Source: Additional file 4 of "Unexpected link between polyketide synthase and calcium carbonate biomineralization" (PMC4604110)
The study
The authors use medaka fish (Oryzias latipes) to ask how calcium carbonate mineralization starts in otoliths, the ear stones of the inner ear. They compare wild-type embryos with ha, a spontaneous, homozygous-viable mutant already known from earlier work to have altered otolith development. Otoliths are built in the endolymph, the fluid inside the otic vesicle (OV), from material that includes small 'seeding particles'.

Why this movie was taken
It is part of the basic description of the mutant and is paired with a wild-type movie of the same stage. It shows the left OV of an ha embryo at stage 25 in dorsal view, in a single panel. The image is greyscale with no fluorescent marker; it looks like transmitted light, probably DIC, but the caption does not name the method. Recorded at 1 frame per second and played back 5 times faster than real time; 36 frames, so about 36 s if no frames were dropped. No clock, scale bar or anterior-posterior label is visible.

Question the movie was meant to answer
What is present inside the OV of an ha embryo at this stage, and does anything in it move?

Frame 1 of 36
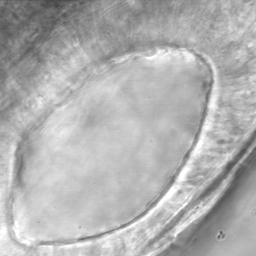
The otic vesicle of this ha embryo is a closed epithelial sac already inflated with endolymph, but it holds no obvious otolith in this focal plane. Its epithelium separates the fluid from surrounding tissue: the lateral wall lies beneath the skin, and the opposite, medial side faces the hindbrain. The epithelium controls the fluid's ions and secretes the proteins on which calcium carbonate will be deposited.

In zebrafish, precursor particles released into the lumen bind the kinocilium tips of the first hair cells, at the two poles of the vesicle, and biomineralization soon follows (PMC4360185); most otic cilia are immotile, with motile ones concentrated near the forming otoliths (PMC3555896). Medaka probably uses a related route. The movie therefore asks whether ha makes free particles and whether they move.

At this moment the endolymph looks almost clear, with only a few tiny specks and soft, out-of-focus shading. The authors' wild-type movie of this stage shows two dark, granular otoliths in one plane, one toward each end of the medial side. Here the matching place at the broad end carries only a rough, bright patch, which could be a sensory patch with apical structures or unmineralized material, though its identity is unclear. The lumen is wide and its border continuous, so failure to inflate a vesicle does not explain the missing stones. One frame cannot show whether anything moves.

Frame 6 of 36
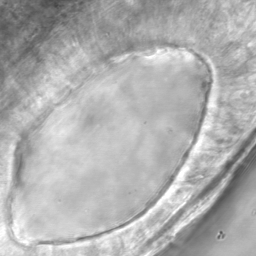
The endolymph of this ha embryo does contain free particles, and they are moving. A slightly larger speck near the lateral wall steps back and forth from second to second but stays in the same neighbourhood, while a smaller one deeper in the lumen wanders, with no steady heading. Others come into view or vanish, probably by crossing the thin focal plane. The walls and a fixed cluster outside the embryo hold nearly still, so embryo drift does not explain this. At the narrow tip, material close to the wall also changes its arrangement from second to second.

Short, irregular, uncoordinated steps fit Brownian motion in a thin fluid. Cilia driving a strong current would carry neighbouring particles along together, and I see no such stream, though weak stirring cannot be excluded. None of the particles is seen joining another or settling on the wall.

The particles may be unassembled seeding material, but they could also be cell debris. They look few, yet the wild-type vesicle, which already has otoliths, shows no more free particles in its plane. A shortage of particles is therefore not needed to explain the missing stones; a failure to gather or mineralize them fits at least as well.

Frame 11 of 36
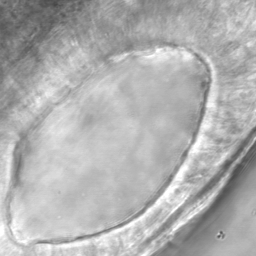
The particles in the endolymph keep wandering independently, and diffusion in depth now accounts for most of the turnover. The larger particle near the lateral wall and the small one in mid-lumen fade within about two seconds without reaching the epithelium, so they probably drifted out of focus rather than being captured or dissolved. Toward the narrower end of the sac, a dark speck jitters about one place, while brighter specks appear near it and at least one of them stays in view for several seconds. Bright and dark may simply mean particles above or below the focal plane, not two materials.

Their steps share no common heading, which still favours Brownian motion over a strong ciliary current. Material beside the wall at the narrow tip keeps rearranging too. Particles move in and out of view without any visible clumping, and no otolith appears along the wall in this plane. The particles are therefore free in the fluid, but ten seconds is too short to tell whether ha fails to capture them, fails to assemble them, or cannot mineralize what they would form.

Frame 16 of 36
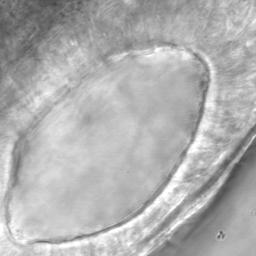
The endolymph of this ha embryo still behaves as a quiet fluid with freely diffusing particles. One bright speck near the narrower end stays in view throughout, wandering a short way toward the narrow tip, so a particle that remains near the focal plane can be followed for many seconds. A dark speck appears in the central-to-lateral lumen and stays visible over the last few seconds, making only small steps. Other faint specks appear too briefly to follow. This mixture fits diffusion through a thin focal plane; a sustained current should have carried all these specks along together.

The epithelium keeps its shape, and its very slight shift together with the neighbouring tissue is probably embryo drift, not contraction of the vesicle. Beside the wall at the narrow tip, dark granules are mobile: they change arrangement every second, sometimes lining up as a short streak and sometimes appearing as a dot. They could be free particles or a moving cilium, and I would not call this capture. No aggregate or otolith appears on the wall.

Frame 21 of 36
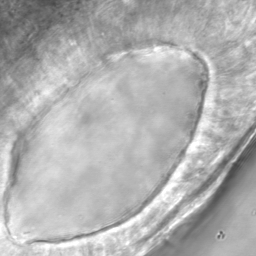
The endolymph of this ha embryo remains a still fluid crossed by independent particles, and the dark material at the narrow tip now looks like a short rod turning over. It appears as a streak along one direction, a second later as a dot, then as a streak roughly at right angles, then along the first direction again. Its length is about 3% of the vesicle's. Free specks that step just as far between frames look round, so motion blur is an unlikely cause of the streak. A freely tumbling rod or a pair of joined particles would give this sequence, seen side-on and end-on; a swinging cilium is possible, but one frame per second cannot show beating. This weakens my earlier suggestion that the granules might be single free particles.

The dark speck in the central-to-lateral lumen is lost for a second or two and then probably seen again, with a small net move toward the lateral wall, before it fades while still far from it, as expected of a particle leaving the focal plane. A new speck appears toward the broad end, and the bright round one near the narrow end stays in view. Without a shared heading, diffusion still explains them better than a strong current. A soft, dark body close to the lateral epithelium is coming into focus and keeps its place. No otolith forms in this plane.

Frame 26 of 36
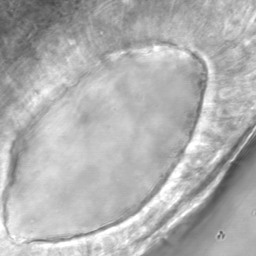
The endolymph of this ha embryo keeps its diffusing particles. The dark speck toward the broad end holds nearly still for a second, then jumps and fades over the next few. A second dark speck appears near the bright patch at the broad end and is hard to follow against the uneven background there, so I cannot tell whether it reaches the wall. A bright one near the narrow end wanders about one place, so nothing sweeps the particles along together.

The rod-like object at the narrow tip does not leave: it is a compact dark spot over the next two seconds and lengthens again into an oblique streak near the end of this interval, closer to the lateral wall. A passing, blurred particle is therefore unlikely. A short rod or joined pair moving near the wall fits best, although a cilium swinging in and out of focus is still possible.

Fine, dark granules become clearer along the lateral epithelium. The embryo shifts slightly while the cluster outside stays put, so a small drift or tilt has probably brought apical projections or adherent material into focus. No particle is seen travelling to this wall and sticking, so I would not read it as capture. No otolith or growing clump appears in this plane.

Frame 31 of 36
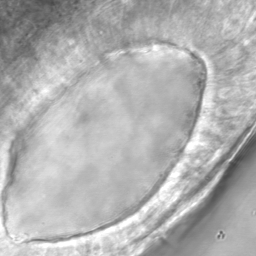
Free particles in this ha embryo's endolymph are still diffusing one by one. Near the narrow end, the bright speck seen before makes small, uneven steps, and a dark speck then appears beside it. For about two seconds both are visible together, so they are two particles, not one that changes from bright to dark. They may lie at different depths or differ in kind; these frames do not decide that. Although they come close, they do not stay together: the dark one takes its own steps, and no joining is seen. Specks in mid-lumen are too brief to link with confidence, and no shared heading suggests a strong current.

At the narrow tip the rod-like object persists, showing as a streak of changing slant or as a spot. It lies beside bright dots that keep their places on the wall, so mobile and wall-attached material sit side by side there.

Granules on the lateral epithelium also keep their places along the wall. That fits apical projections or material already attached, though not necessarily captured seeding particles. The skin and wall shift slightly while the outside cluster stays fixed, so slow embryo drift or tilt probably changes what is in focus. No otolith or clump forms in this plane.

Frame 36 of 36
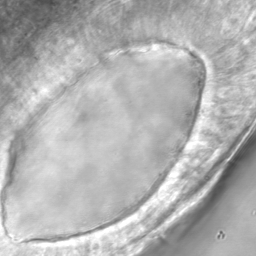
The endolymph of this ha embryo ends the movie as it began, with free particles and no otolith or growing clump in this plane. The specks near the narrow end can no longer be followed with confidence, and a few mid-lumen specks appear too briefly to link. Taken over the whole movie, the particles that can be followed step about 1.5% of the vesicle's length each second, neighbours show no shared direction, and their spread grows roughly in proportion to time. Passive diffusion remains the simplest account, with weak stirring not excluded.

The rod-like object at the narrow tip is a slanted streak, then a small dark spot a second later, and then fades. Over the movie it has shifted by more than its own length, which fits a free rod or joined pair of particles better than a cilium anchored in one place, though one frame per second could not resolve beating.

Granules on the lateral epithelium stay in place, and I see no capture. So ha has mobile particles, and in the plane filmed they are no fewer than in wild type, where two otoliths already stand. The defect therefore looks more like a failure to assemble or mineralize an otolith than a lack of free particles, but one plane of one embryo cannot settle this.

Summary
The otic vesicle epithelium encloses endolymph, regulates its ions and secretes otolith proteins. In zebrafish, kinocilia of the first hair cells bind precursor particles from this fluid (PMC4360185); medaka probably uses a related route. In this stage 25 ha embryo, the vesicle is inflated, but no otolith is visible in the focal plane from 0 to 35 s. The wild-type movie of the same stage shows two dark, granular otoliths, one toward each end of the medial side. From the start, small free particles move independently in the ha endolymph. Many come and go within seconds, probably by crossing the focal plane, but one bright speck near the narrow end can probably be followed from about 6 s to about 29 s. From about 15 s, a dark speck in the central-to-lateral lumen makes small steps, then fades away from any wall. At the narrow tip, mobile material is present for almost the whole movie and from about 12 s looks like a short rod turning over. From about 15–20 s, granules come into focus on the lateral epithelium as the embryo drifts slowly. No capture or growing clump is seen.

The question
The movie answers most of it. This ha vesicle contains endolymph with small free particles, and they move. Compare frames 1, 11, 21 and 26, where the particles occupy different places. Followed particles step about 1.5% of the vesicle's length per second, pairs seen at the same time share no heading, and their spread grows roughly in proportion to time. The vesicle drifts by only 2–3% of its length over the whole movie, which cannot explain this. Brownian motion is the simplest reading, although weak ciliary stirring is not excluded. Counted the same way, ha shows at least as many free particles in its plane as wild type, so scarcity does not explain the missing otoliths; failed assembly or mineralization is likelier. In zebrafish otogelin mutants, too, particles accumulate in the lumen when seeding fails (PMC4360185). One plane of one embryo cannot show that no otolith exists, or identify the particles.

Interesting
A short rod-like object at the narrow tip (clearest in frames 18–21 and 27–33) shows as a streak in changing directions and at times as a dot. It is about 3% of the vesicle's length and shifts by more than its own length, so a tumbling rod or two joined particles seems likelier than a fixed cilium; confidence is moderate. Recording at hundreds of frames per second, plus acetylated tubulin staining, would distinguish them.

Granules on the lateral epithelium (about frame 16 onward, clearest in frames 26–36) keep their places along the wall. They could be apical projections, secreted material or particles stuck at an abnormal site. I am confident they stay put, but unsure what they are, because drift may have brought them into focus. Depth imaging with otolith-protein and cilia staining, in ha and wild type, would test this.

A rough, bright patch persists along the wall at the broad end, where the wild-type vesicle carries one of its otoliths. It could be a sensory patch, unmineralized otolith material, or simply an obliquely viewed wall. I am fairly sure it is fixed, but not of its identity. Hair-cell markers and staining for otolith matrix and calcium would show whether a seeding site forms in ha and fails only to mineralize.

